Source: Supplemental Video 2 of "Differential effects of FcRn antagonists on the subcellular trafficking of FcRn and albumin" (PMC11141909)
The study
FcRn is a receptor that binds IgG and albumin in acidic endosomes and returns them to the cell surface, saving them from breakdown in lysosomes. The authors compare several drugs that block FcRn (full-length antibodies and an engineered Fc fragment) and test what they do to the receptor and to albumin in cultured cells and mice.

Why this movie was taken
It is one of five matching movies, one per treatment. Here the cells received the unmodified Fc fragment of human IgG1 (Fc-IgG1-WT), used as a control; the figure legend gives 500 nM for the treatments. The cells are live human HEK293 cells stably expressing human FcRn fused to GFP (green) with β2 microglobulin. Single panel; spinning disk confocal, 40× objective, each frame a maximum intensity projection of a Z-stack (0.57 µm steps). Treatment was added immediately before imaging (time 0). One frame every 20 min, with a printed clock from 0 to 940 min. No scale bar in the frames.

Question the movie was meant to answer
Do the amount and distribution of FcRn-GFP in the cells change over about 16 hours with this treatment, and if so how?

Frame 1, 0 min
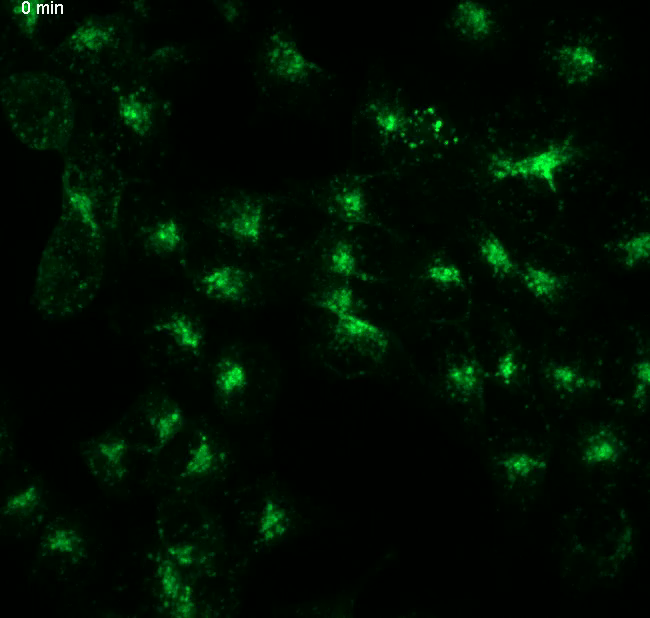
These HEK293 cells hold most of their FcRn inside, on endosomes, which suits a receptor that works mainly in acidic compartments. From other work, FcRn pairs with β2 microglobulin to leave the ER, then cycles between endosomes and the plasma membrane. Cells take up IgG and albumin with fluid; near pH 6 the receptor binds both, at separate sites, and carries them back to the surface, where neutral pH makes it let go. Wild-type Fc keeps this pH switch, so it should ride the normal cycle as a ligand, whereas blockers that grip FcRn at both pH values could hold on to it and perhaps divert it to lysosomes. This control asks whether ordinary Fc loading alone changes receptor amount or location.

At time 0, Fc has had almost no time to act, so this is the baseline. In most cells FcRn-GFP gathers in one compact cluster of puncta, probably recycling endosomes around the centrosome beside the unlabelled nucleus, with some Golgi possibly included. Smaller puncta, probably sorting endosomes and carriers, scatter outward, and only faint cell edges suggest surface receptor. Cells already differ: a few have dispersed, dim puncta, and one group of unusually large, bright vesicles could be swollen endosomes or lysosomes, perhaps in a stressed cell.

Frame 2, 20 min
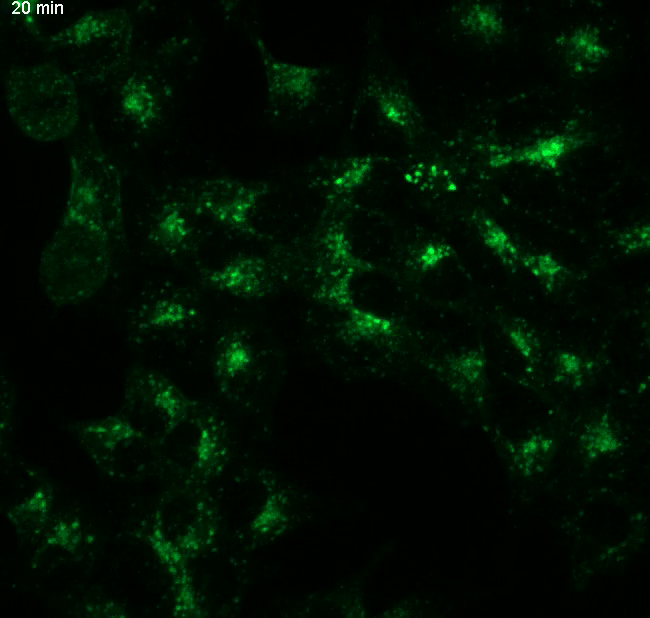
FcRn stays inside the cells and its total in the field is unchanged, but its endosomes spread out of their clusters across most of the field. The brightest juxtanuclear clusters lose about a fifth of their peak brightness, the largest shared change in any single interval so far, while more small puncta appear in the surrounding cytoplasm. The pair that touch and the chain of cells at the centre show it clearly, as their clusters resolve into separate puncta. In other work, fluid-phase cargo reaches sorting endosomes within minutes, so Fc could already be meeting the receptor there. Fc is not needed for this change, however, because cells given medium alone in the matching movie loosen by a similar amount in the same 20 minutes. Recovery from the medium change, or settling of cells and focus on the stage, are better guesses. No cell edge brightens clearly, so there is no sign of receptor building up at the surface.

The cells also move and change shape, and each cluster travels with its cell. The large bright vesicles shift together away from their neighbour's cluster, which suggests they belong to a separate, mobile cell, possibly a stressed one.

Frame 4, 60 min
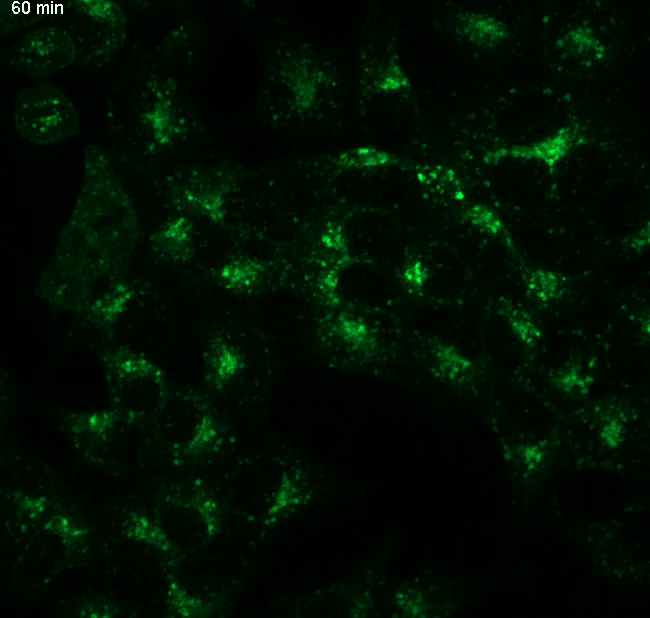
Forty minutes later, ordinary Fc has still not changed how much FcRn the field holds or moved it to the surface. The clusters stay about a quarter dimmer at their peaks than at time 0, but nearly all of that came in the first 20 minutes, so the early spreading has almost stopped. The compact cluster in the central cell tightens again while others spread, which fits ordinary endosome traffic more than a growing Fc response.

The clearest change is cell division. A rounded cell with dim, scattered FcRn signal stays round until 40 min, then two smaller round cells occupy its place by 60 min, each with brighter inner puncta. In other human cells, early endosomes gather at the spindle poles as mitosis begins, then disperse as it proceeds (PMC6163544), so some of the baseline "dispersed" cells were probably mitotic. Below them, a neighbour's cluster is lost within a broad, diffuse outline, perhaps mitotic entry or overlap by the adjoining rounded cell.

The touching pair has separated, leaving a thin process between them. The large vesicles remain together, now with smaller puncta among them.

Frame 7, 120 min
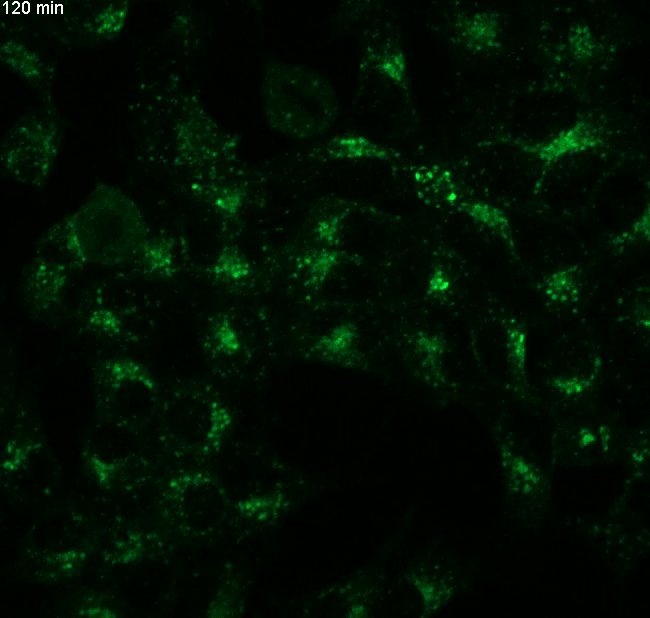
Cell division, rather than Fc, drives the biggest FcRn changes this hour. The cell whose cluster had vanished into a broad outline has rounded by 80 min and stays round and dim, which supports mitotic entry over overlap. The dim rounded cell that touched it is gone by 80 min, and separate groups of puncta lie there instead, probably in its daughters. Near the top, another cell loses its juxtanuclear cluster, rounds by 100 min, and now has a dark bar across diffuse signal, probably a metaphase plate excluding FcRn membranes. A third, near the right edge, goes from clustered to round and dim by 80 min; by 120 min compact bright clusters lie in its place, probably daughters' endosomes regathering.

This fast loss and recovery fits redistribution of existing receptor better than degradation and resynthesis. The earlier daughters have flattened and regained puncta, one with a clear cluster.

Interphase cells keep FcRn in juxtanuclear endosomes, only slightly dimmer than an hour ago, with no clear surface gain. Two hours of wild-type Fc thus leaves the receptor's usual location intact, although its rate of cycling is not reported here. The large-vesicle cell persists, so its state is not brief.

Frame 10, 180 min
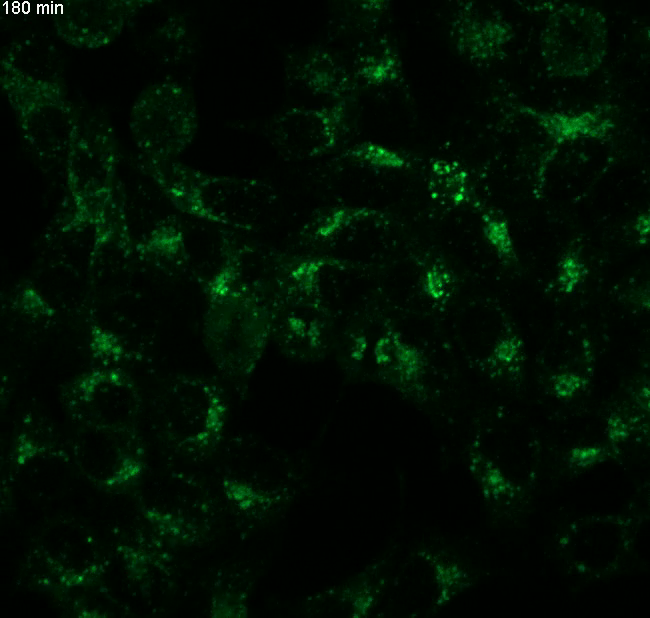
Mitosis keeps reshaping FcRn distribution, and one cell now shows the whole cycle. A central cell beside the cell-free gap loses its juxtanuclear cluster by 140 min, stays round and diffuse at 160 min, and by 180 min compact bright clusters lie on either side of its place, probably in two daughters. Recovery within about 20 minutes again favours regathered endosomes over new synthesis.

The two round cells from the last note also divide: the left one by 140 min, the dark-barred one by 160 min, which supports the metaphase reading. Their daughters regain puncta while flattening. Next to the central division, another cell loses its cluster and turns diffuse between 160 and 180 min, probably entering mitosis.

Two other rounded cells keep scattered puncta for 40 minutes, so their stage is uncertain. Total FcRn in the field equals that at time 0, with no clear surface gain, so three hours of wild-type Fc brings no visible receptor loss. Clusters are about a third dimmer at their peaks than at time 0, but those in medium alone have dimmed as much, so this spreading does not need Fc. The large-vesicle cell persists, some vesicles now appearing ring-like, consistent with FcRn on the limiting membrane of swollen endosomes.

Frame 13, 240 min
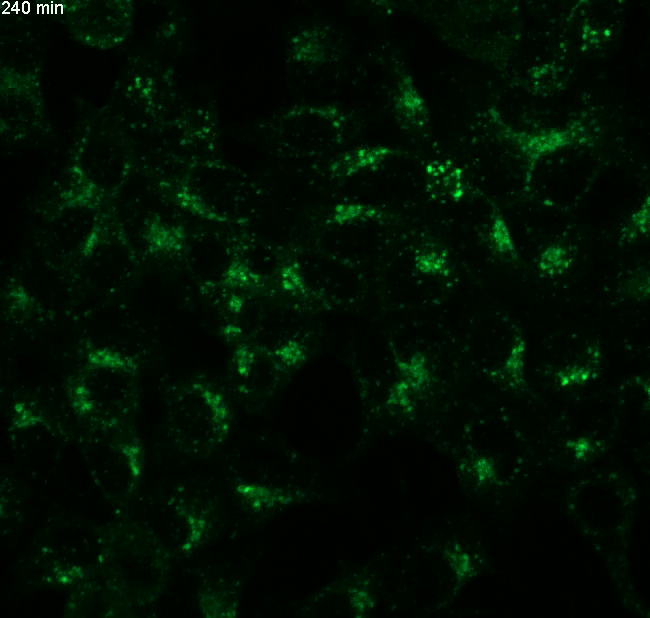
Mitosis is still the main force moving FcRn around, and this hour resolves two open questions. The cell I suspected of entering mitosis beside the central division stays round and diffuse. Its signal surrounds one dark zone at 200 min and two parallel dark bands at 220 min, as expected if chromosomes exclude membrane at metaphase and then separate. By 240 min compact bright clusters occupy its place, probably in its daughters.

The two rounded cells whose stage was uncertain were also mitotic: by 200 min each has given way to two separate groups of puncta. They had kept visible puncta while round, so endosomes here scatter in mitosis but are not all lost as discrete structures. The pair at upper right gathers its puncta into tight groups by 220 min, whereas the left pair's remain loose at 240 min, so regathering takes longer in some cells than in others.

A cell near the top loses its cluster and becomes round and diffuse by 240 min, and one at lower left becomes round and dim; both are probably entering mitosis.

Interphase clusters change shape without a shared trend, and the large-vesicle cell persists. Four hours of wild-type Fc brings no evident receptor loss or surface gain.

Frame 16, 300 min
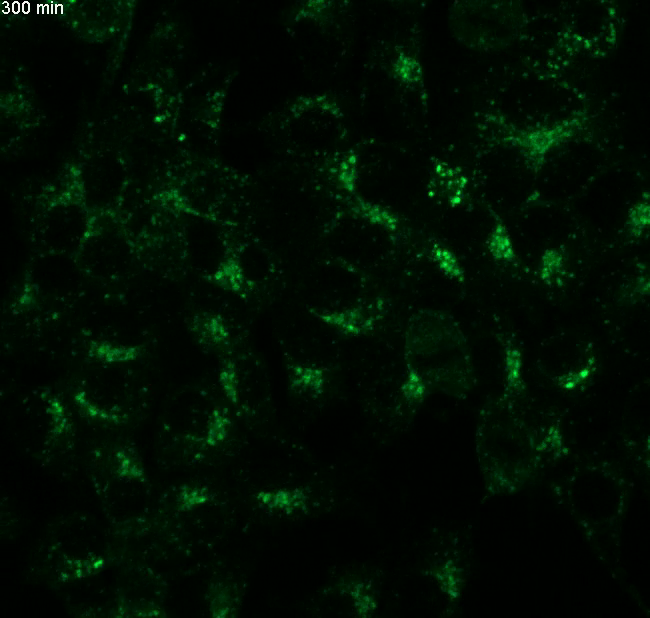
Mitosis continues to scatter FcRn endosomes one cell at a time, and a neighbouring pair now gives a useful internal comparison. Right of the central gap, one of two touching clusters loosens into haze by 280 min. By 300 min that cell is round and diffuse, with a dark band that fits a metaphase plate. The adjoining cell keeps a compact cluster in the same Fc-containing medium, so the dispersal follows cell-cycle state rather than treatment. A cell just below and to its right loses its cluster between 280 and 300 min, probably also entering mitosis.

The hazy cell at the top rounds up, supporting mitotic entry, but has not divided. The round cell at lower left gives way to loose puncta by 300 min, so it may have divided. Left of the gap, small separate clusters regather into larger ones.

The dark oval gap disappears between 280 and 300 min as neighbours probably spread over it, though a non-expressing round cell flattening could look the same. After five hours, interphase FcRn shows no obvious loss or surface gain.

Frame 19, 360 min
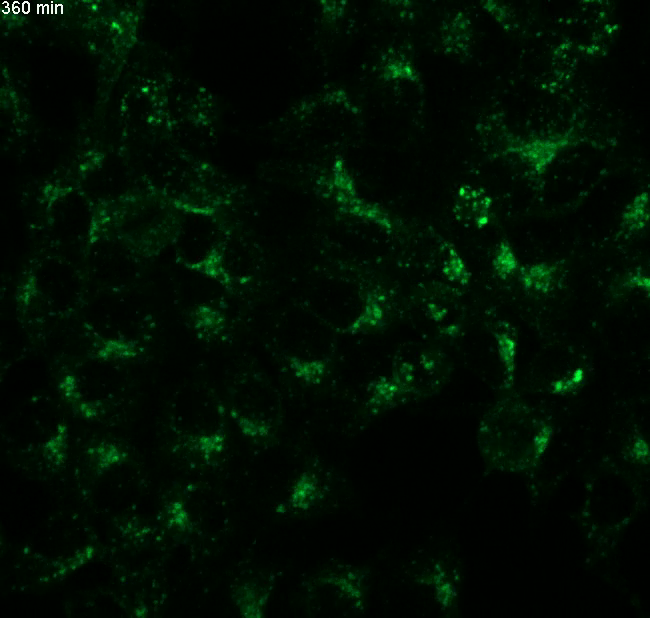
Mitosis again returns FcRn to compact endosomes without visible loss. The metaphase cell of the neighbouring pair keeps its dark band and diffuse signal through 340 min, and by 360 min two groups of small, bright clusters occupy its place, probably one group per daughter. Signal was dim for at least 40 minutes but condensed within 20, which fits endosomes dispersing during mitosis and then being gathered along microtubules. The partner kept its cluster throughout, strengthening the comparison.

The round cell at the top also appears to have divided: puncta reappear by 320 min and form separate groups by 360 min. Below the pair, the other suspected mitotic cell is round and diffuse but still undivided after an hour; the bright cluster at its edge probably belongs to a neighbour. On the left, a cell whose puncta were already scattered becomes round and diffuse by 320 min, with a dark central bar, and has not clearly divided.

The large-vesicle cell persists. At six hours of wild-type Fc, interphase FcRn remains juxtanuclear and similarly bright, without clear surface gain.

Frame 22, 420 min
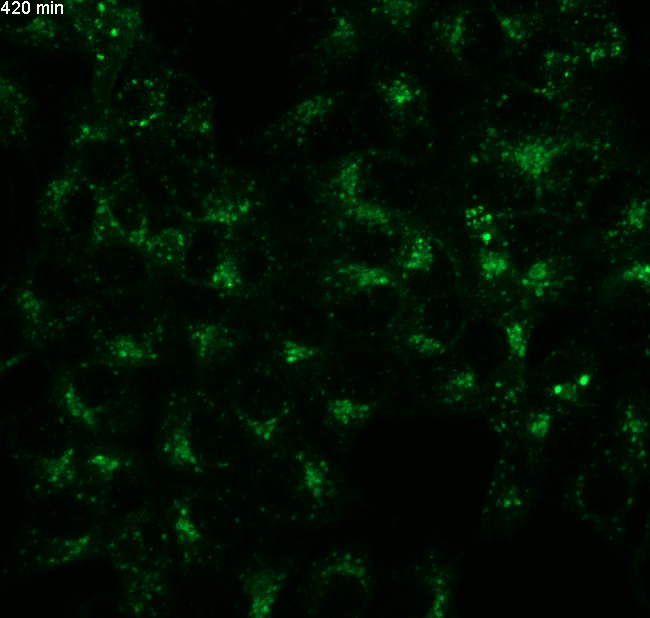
Both cells left in mitosis at six hours now complete it and recover discrete FcRn endosomes. The round cell below the pair shows puncta again by 380 min, and these separate into upper and lower groups by 420 min, probably in two daughters; the bright cluster beside it persists throughout, supporting its assignment to a neighbour. The dark-barred cell on the left stays diffuse at 380 min, then regains puncta by 400 min, which form several clusters.

The daughters of the earlier metaphase cell show a later step: their small clusters merge into what looks like one juxtanuclear cluster each by 400 to 420 min, as expected if endosomes gather around each centrosome.

One cell near the right edge behaves differently. Two bright spots within its elongated cluster grow more distinct and stand apart by 400 min with dimmer puncta between them, perhaps tightly packed or fused endosomes or lysosomes. The large-vesicle group changes too: it shrinks from a broad cluster to a few bright vesicles and one separate spot by 420 min, perhaps by fusion or receptor loss. These cells change separately from their neighbours, so neither looks like a shared Fc response. Seven hours of wild-type Fc still brings no evident receptor loss or general surface gain.

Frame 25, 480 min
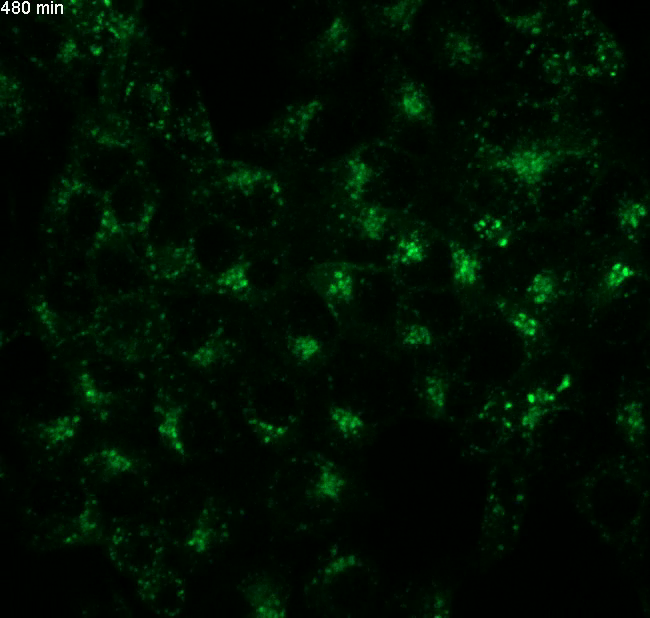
With the last followed mitoses complete, interphase FcRn endosomes dominate this hour, and in some cells they become coarser. In the central cell and several to its right, hazy juxtanuclear clusters resolve into fewer, larger, brighter puncta, some by 460 min and others by 480. Endosome fusion, or slower exit of receptor from them, could produce this, as could tighter packing; a focus change is less likely because adjoining clusters stay fine-grained. Bright puncta across the field rise only a little, so this is not a general shift.

The cell with two intense spots keeps them through 440 min; then the inner one gives way to several bright puncta and the outer becomes elongated, which suggests mobile endosomal membrane rather than inert aggregate. Bright, enlarged puncta also lie in a neighbour, probably a daughter of the division at 380 min, so some coarse endosomes may be a stage of regathering after mitosis.

On the left, one cell's cluster fades into broad haze after 440 min, and the cell has a rounded outline by 480, probably mitotic entry. The large-vesicle cell persists with fewer vesicles. Eight hours of wild-type Fc still shows no evident receptor loss or general surface gain.

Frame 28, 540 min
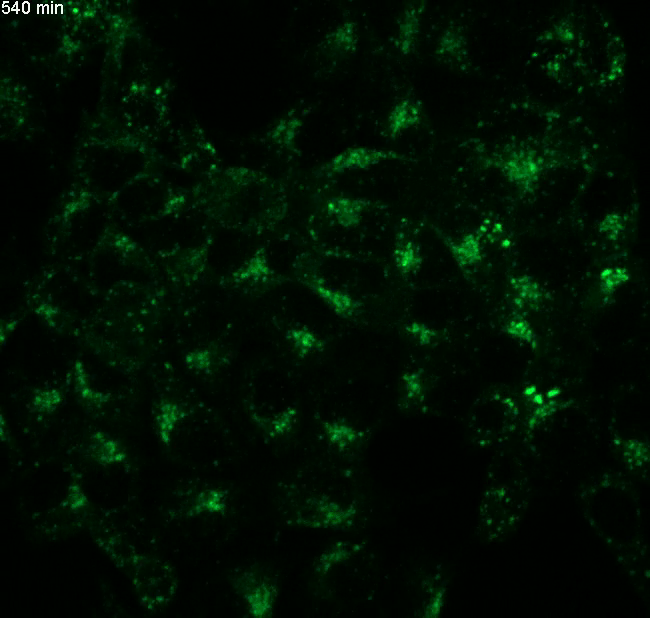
Endosome coarsening proves reversible in the central cell, which argues against progressive receptor retention there. Its large puncta look ring-like at 500 min, as FcRn on the membrane of enlarged endosomes would, then give way to a finer, elongated cluster beside the nucleus by 520 to 540 min. Some clusters to its right also become finer. Endosomes could be dividing or shedding tubules that carry receptor away, though rearrangement within the cluster would look similar.

Left of the central cells, a cell keeps its juxtanuclear cluster until 520 min but has only broad, diffuse signal by 540, probably mitotic entry. The hazy cell farther left keeps a rounded outline with scattered puncta at 500 to 520 min, and by 540 its outline lengthens. It has gone about an hour without its cluster and has not clearly divided, so a slow mitosis is likely.

A few cells on the right keep intense compartments, and their neighbours stay fine-grained, so this remains cell-specific. After nine hours of wild-type Fc, interphase FcRn shows no evident loss or general surface gain.

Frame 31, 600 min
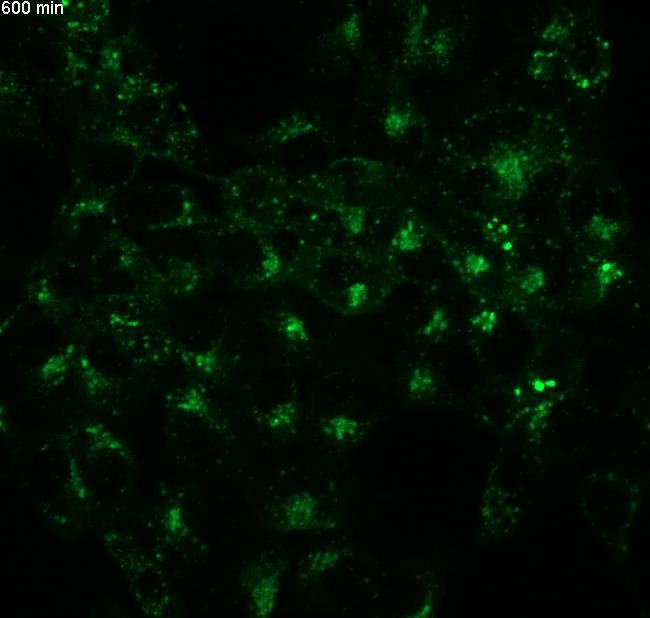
FcRn again moves between compact and scattered endosomes one cell at a time, with no shared shift after ten hours of wild-type Fc. On the left, the hazy cell completes its slow mitosis: by 560 min two adjoining cells lie in its place, the upper with a pair of bright compartments and the lower with a compact cluster. The upper pair becomes elongated by 600 min while the lower cluster loosens again, so endosomes regather quickly and then keep rearranging. The receptor had been dispersed for about 100 minutes rather than lost.

The suspected mitotic cell left of the central group stays round and diffuse at 560 min and keeps a broad, hazy outline with more scattered puncta at 580 to 600, still undivided. Just to its right, a cell's arc-shaped cluster thins against its outer edge and by 600 min leaves only haze and a faint rim, probably mitotic entry.

The central cell's elongated cluster contracts into a compact patch as a faint outline appears around the cell. This could be some surface FcRn, or cytoplasm seen edge-on as the cell rounds; most other cells show no such gain.

The intense spots on the right draw together, by clustering or fusion, and the large-vesicle cell persists.

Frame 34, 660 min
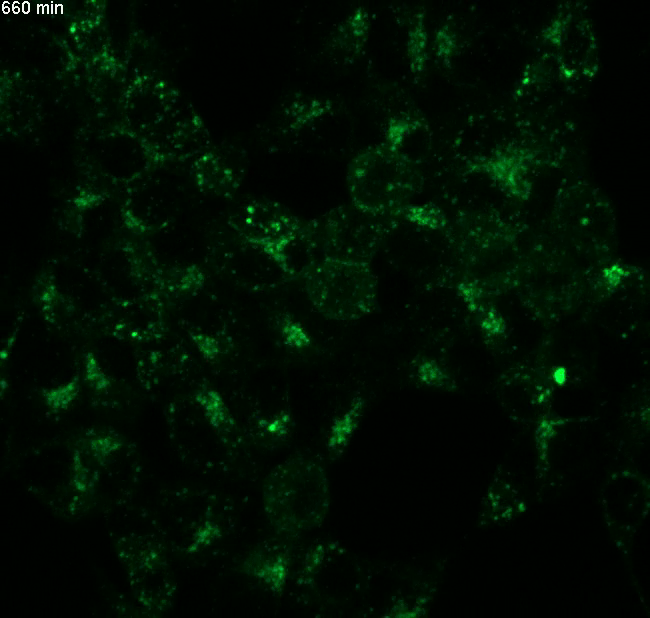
Mitosis is scattering FcRn in an unusually large group of cells at once, but cell-cycle state still explains it better than Fc. The central cell keeps its compact cluster and outline at 620 min, loosens it at 640, and by 660 is round with only diffuse signal and small puncta. The outline therefore probably reflected mitotic rounding rather than surface receptor gain. The cell just above it loses its own cluster by 620 min and turns diffuse, and the cell with the thinned arc also rounds up. A cell left of the large gap goes from clustered to round and dim by 620 min and is still undivided at 660. Two clusters on the right break into haze between 620 and 640 min, taking nearby enlarged vesicles out of clear view, so these cells are probably entering mitosis too. At the outer right margin another cell loses its cluster by 620 min and then carries faint haze with one bright spot. Cells beside all of them keep compact clusters.

Left of the central group, the suspected mitotic cell becomes two small round cells with separate puncta by 620 min, supporting division. On the right, the intense spots condense into one compact body, by fusion or tight packing.

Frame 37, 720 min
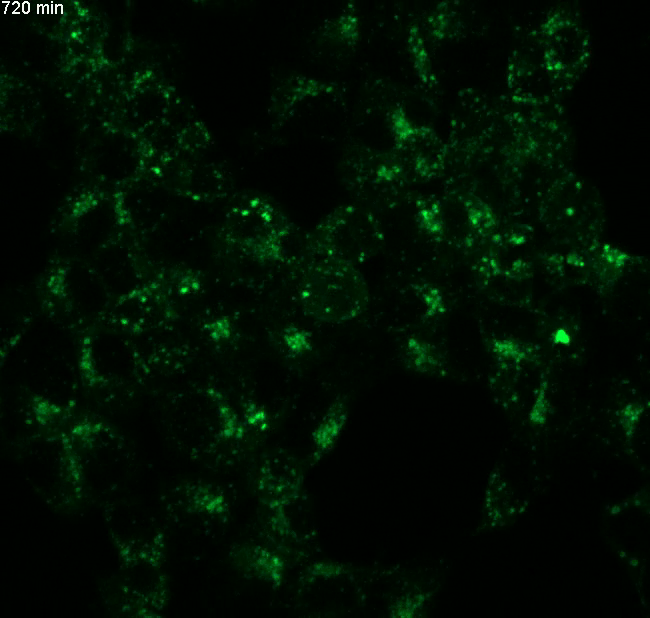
Several cells scattered by mitosis now regather FcRn into discrete endosomes, so their dimness was again redistribution rather than loss. On the right, the two hazy cells stay diffuse at 680 min, then bright puncta appear by 700 and form several separate clusters by 720, which fits two divisions. Some of these puncta are coarse, like the enlarged vesicles that had dropped from view. The round cell left of the large gap becomes two smaller cells by 680 min, as does the one below the upper gap by 700; the first pair's puncta stay loose, while the second pair's gather into clusters by 720. Bright puncta across the field become more numerous as these cells recover.

The central cell and the one just above it remain undivided after about an hour, with a few brighter puncta, so both mitoses may be slow. The cell at the outer right margin also stays hazy with its single bright spot. Toward the upper right, a broad cluster narrows by 700 min and is scattered puncta by 720, possibly mitotic entry.

The intense compact body persists. Twelve hours of wild-type Fc still brings no evident receptor loss or general surface gain.

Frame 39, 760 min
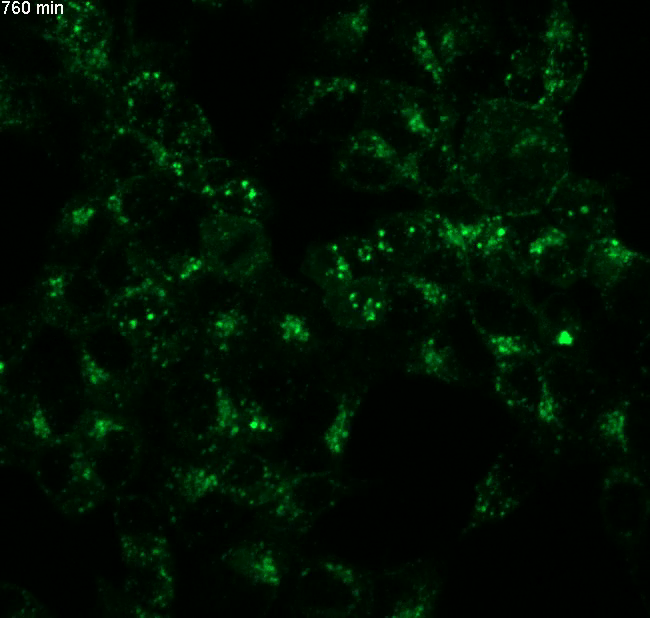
Two slow central mitoses finally end, and their daughters recover FcRn endosomes quickly. The central cell and the one above it are still round or hazy at 720 min, but by 740 a small arc of about four cells replaces them, with puncta along their edges, which fits both cells dividing. The lower pair is the clearer, and its puncta are fewer, coarser and gathered inward by 760, as expected if endosomes are drawn toward each centrosome and some fuse. Mitosis took at least an hour, yet the receptor reappeared in bright compartments within 20 to 40 minutes.

Left of the upper gap, a cell's hazy cluster disperses by 740 min, and by 760 a dark bar crosses its diffuse signal, probably a metaphase plate. The coarse vesicles just above stay bright, so they probably belong to a neighbour. The suspected mitotic cell at upper right rounds up, supporting entry; it is unusually large, possibly polyploid. On the right, the loose post-mitotic puncta condense into compact clusters.

Interphase FcRn and the intense body persist, without evident receptor loss or general surface gain.

